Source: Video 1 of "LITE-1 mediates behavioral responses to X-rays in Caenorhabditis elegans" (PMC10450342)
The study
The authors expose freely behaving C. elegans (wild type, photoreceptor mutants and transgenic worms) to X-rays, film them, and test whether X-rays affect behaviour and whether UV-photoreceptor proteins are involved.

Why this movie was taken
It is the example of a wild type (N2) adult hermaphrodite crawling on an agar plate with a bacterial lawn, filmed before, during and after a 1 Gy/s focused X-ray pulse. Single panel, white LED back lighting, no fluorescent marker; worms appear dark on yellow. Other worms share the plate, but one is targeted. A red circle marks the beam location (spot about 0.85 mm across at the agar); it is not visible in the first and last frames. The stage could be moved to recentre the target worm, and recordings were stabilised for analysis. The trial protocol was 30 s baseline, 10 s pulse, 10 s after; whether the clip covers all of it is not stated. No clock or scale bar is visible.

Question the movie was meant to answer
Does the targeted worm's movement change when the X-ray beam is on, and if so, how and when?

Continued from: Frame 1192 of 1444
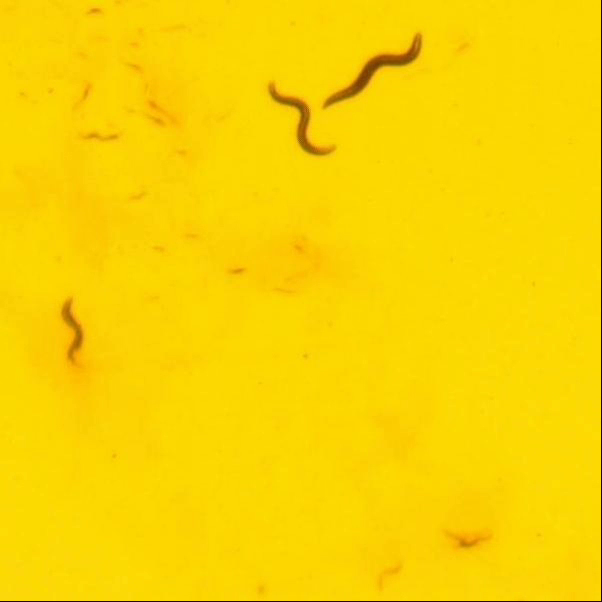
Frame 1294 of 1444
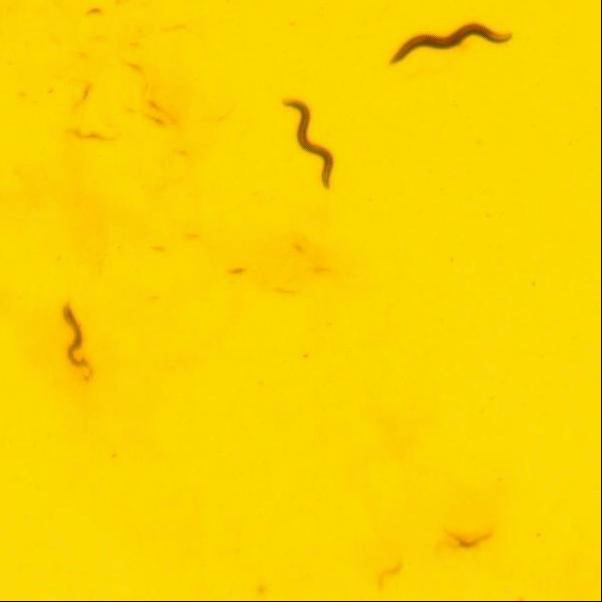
The adult keeps roaming to about five seconds after the pulse, but it is clearly slower than during its exit from the beam. It covers about two-thirds of a body length in about 3.5 s, roughly half its exit pace, and eases from about 0.2 to 0.15 body lengths per second within the interval. Its head swings from side to side, its bends keep travelling tailward and its tapered tail follows through the same track, with no pause or reversal. AVB and B-type motor neurons probably still hold the forward state, with a slower rhythm. This fits a fading evoked drive, though food-dependent slowing or ordinary variation would look the same.

The large untargeted worm now behaves differently: it slips briefly backward by about a tenth of its length, then creeps forward about a quarter of it. The target never stops while this worm backs up, so the two are not moving in step and running is not simply a plate-wide state. A spontaneous roam by the target is still possible. The nearest neighbour mostly stays put, though a thin curl extends from its lower end.

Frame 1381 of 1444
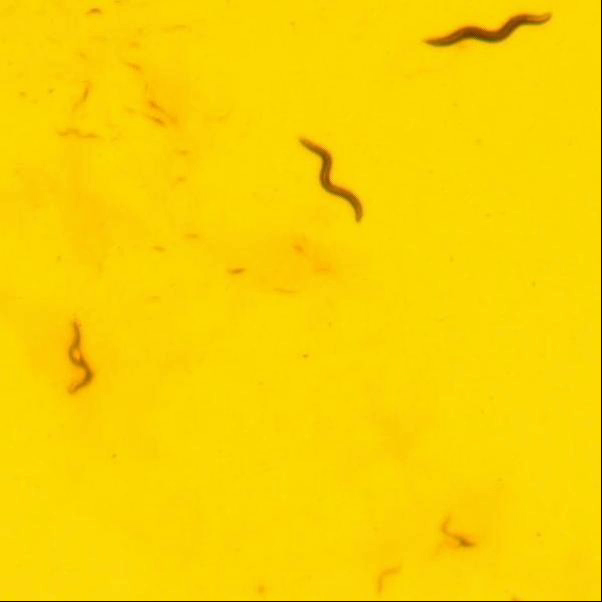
The adult keeps crawling forward at first, but its drive weakens further and by about eight seconds after the pulse it has stalled. It advances about a third of a body length in three seconds, a distance it covered in under one second while leaving the beam, and almost all of that comes before the last half second. Its head lifts, dips and lifts again, and in that final part the tail stops while the head keeps swinging. AVB and B-type motor neurons probably still set direction, as no reversal appears, but with a slower rhythm. That fits the gradual fading of an evoked state or of lingering oxidants; slowing on food would look similar.

The large untargeted worm also goes forward, covering almost half its length with one slight backward slip near the end. The target therefore no longer outpaces an animal outside the beam, although it has not resumed baseline shuttling.

The nearest neighbour's thicker body now feeds into the curl its thin end had extended, so that curl was the start of a crawl. Spontaneous movement remains common here.

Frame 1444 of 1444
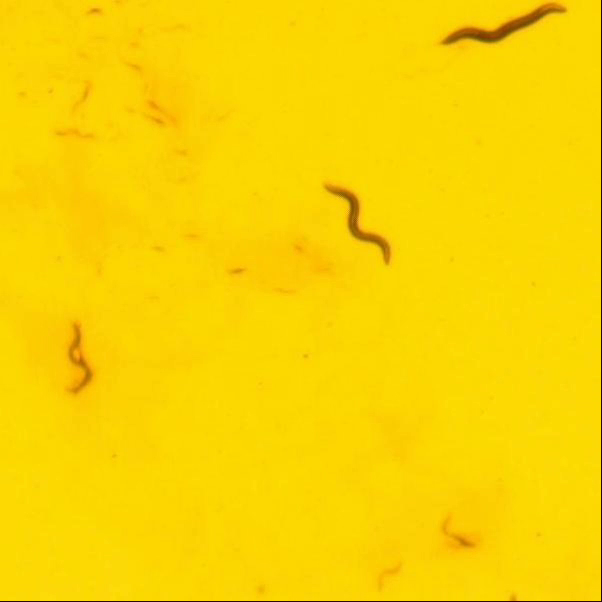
The adult stays stalled for about the first second of this interval and then starts forward again, about ten seconds after the pulse. Its head lifts and lingers while the tail stays almost still. The tail then begins to creep, and in the last half second or so the head pushes outward and the tail follows at roughly 0.1 body lengths per second, with no reversal. The total is about a tenth of a body length in about two seconds. AVB drive to the B-type motor neurons has probably weakened while head muscles keep probing. This pause resembles dwelling, but the worm has not returned to baseline shuttling and is moving again as the clip ends.

The large untargeted worm now outpaces it, crawling steadily for about half its length, so the stall is not plate-wide or a timing artefact. The nearest neighbour hardly moves.

Overall, the adult went from shuttling to a sustained run a few seconds after beam onset, left the beam, then gradually slowed to a pause. That fits an evoked, fading escape, perhaps through LITE-1 or oxidants. With spontaneous runs nearby, one trial cannot prove it; unirradiated trials and photoreceptor mutants are needed.

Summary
The adult's crawling depends on opposing AVB-driven forward and AVA-driven reverse circuits, known from other work, whose motor neurons send bends along the body against the agar. Through the 30 s baseline it dwelled on the lawn, sliding back and forth by up to about a quarter of a body length through one fixed mid-body bend, with long advances of about 0.1 body lengths per second at most. The beam came on at about 30 s during a forward phase, with no immediate reaction. The worm swung its head, drew back by about a tenth of a body length at around 2 s of exposure, then from about 2.4 s left its old stretch of track. After a brief stall at about 5 s it ran forward, peaking at about 0.4 body lengths per second, some four times its fastest long baseline advance. Its head left the marked beam at about 6.6 s of exposure and its tail at about 9.2 s. The run continued past beam-off at about 40 s at roughly half that pace, slowed to a stall at about 47 to 49 s, and was restarting when the clip ended, without a reversal. Untargeted worms also crawled at times, one at a nearly similar pace during the pulse. Times assume even playback, since there is no clock.

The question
Yes, the targeted worm's movement changed: it went from local shuttling to sustained forward crawling that carried it out of the beam. The last baseline and onset frames (856, 859) show no change. By frame 985, about 4 s into the pulse, it had passed its furthest baseline point; frames 1033 to 1132 show the run, and frames 1192 to 1444 its decay after beam-off. The movie therefore answers clearly what changed and roughly when, but only partly whether X-rays caused it. A worm outside the circle ran too (frames 1060, 1144), and worms leave dwelling spontaneously. One trial cannot separate these, and this movie says nothing about photoreceptors. The companion clips do bear on them, one animal each: a gur-3 mutant also crawled out during its pulse, whereas a lite-1 mutant and a gur-3 lite-1 double mutant stayed inside, which favours an evoked, LITE-1-dependent escape.

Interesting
First, the run outlasted exposure and faded over about seven seconds to a stall. The second worm kept its pace just after beam-off while the target slowed, so the slowing is real, but its cause is open. It could reflect lingering oxidants, a persistent arousal state or food-dependent slowing. Peroxide is reported both to signal through LITE-1 in tail neurons (PMC9521893) and to inhibit LITE-1 (PMC7755287), so oxidants might prolong or end the response. Vary pulse length, add peroxide scavengers and image AVB calcium.

Second, the worm answered with delayed forward travel rather than prompt, sustained withdrawal, although exposure began with its head extended. In other work, light on the front of the body evokes reversal and on the rear forward acceleration (PMC12135013), so whole-body detection may favour running; or oxidants may need time to accumulate. Confidence is low from one animal. Irradiate head or tail alone, vary dose rate, and score many lite-1 and gur-3 mutants.

Third, after the pulse the large untargeted worm passed behind the target and ended with its body along the edge of the former beam spot (frame 1444). The irradiated agar may hold no lasting repellent, or too little at the edge. This is weak evidence, because it mostly skirted the spot. Irradiate empty lawn, then score naive worms entering irradiated and sham patches at set delays.

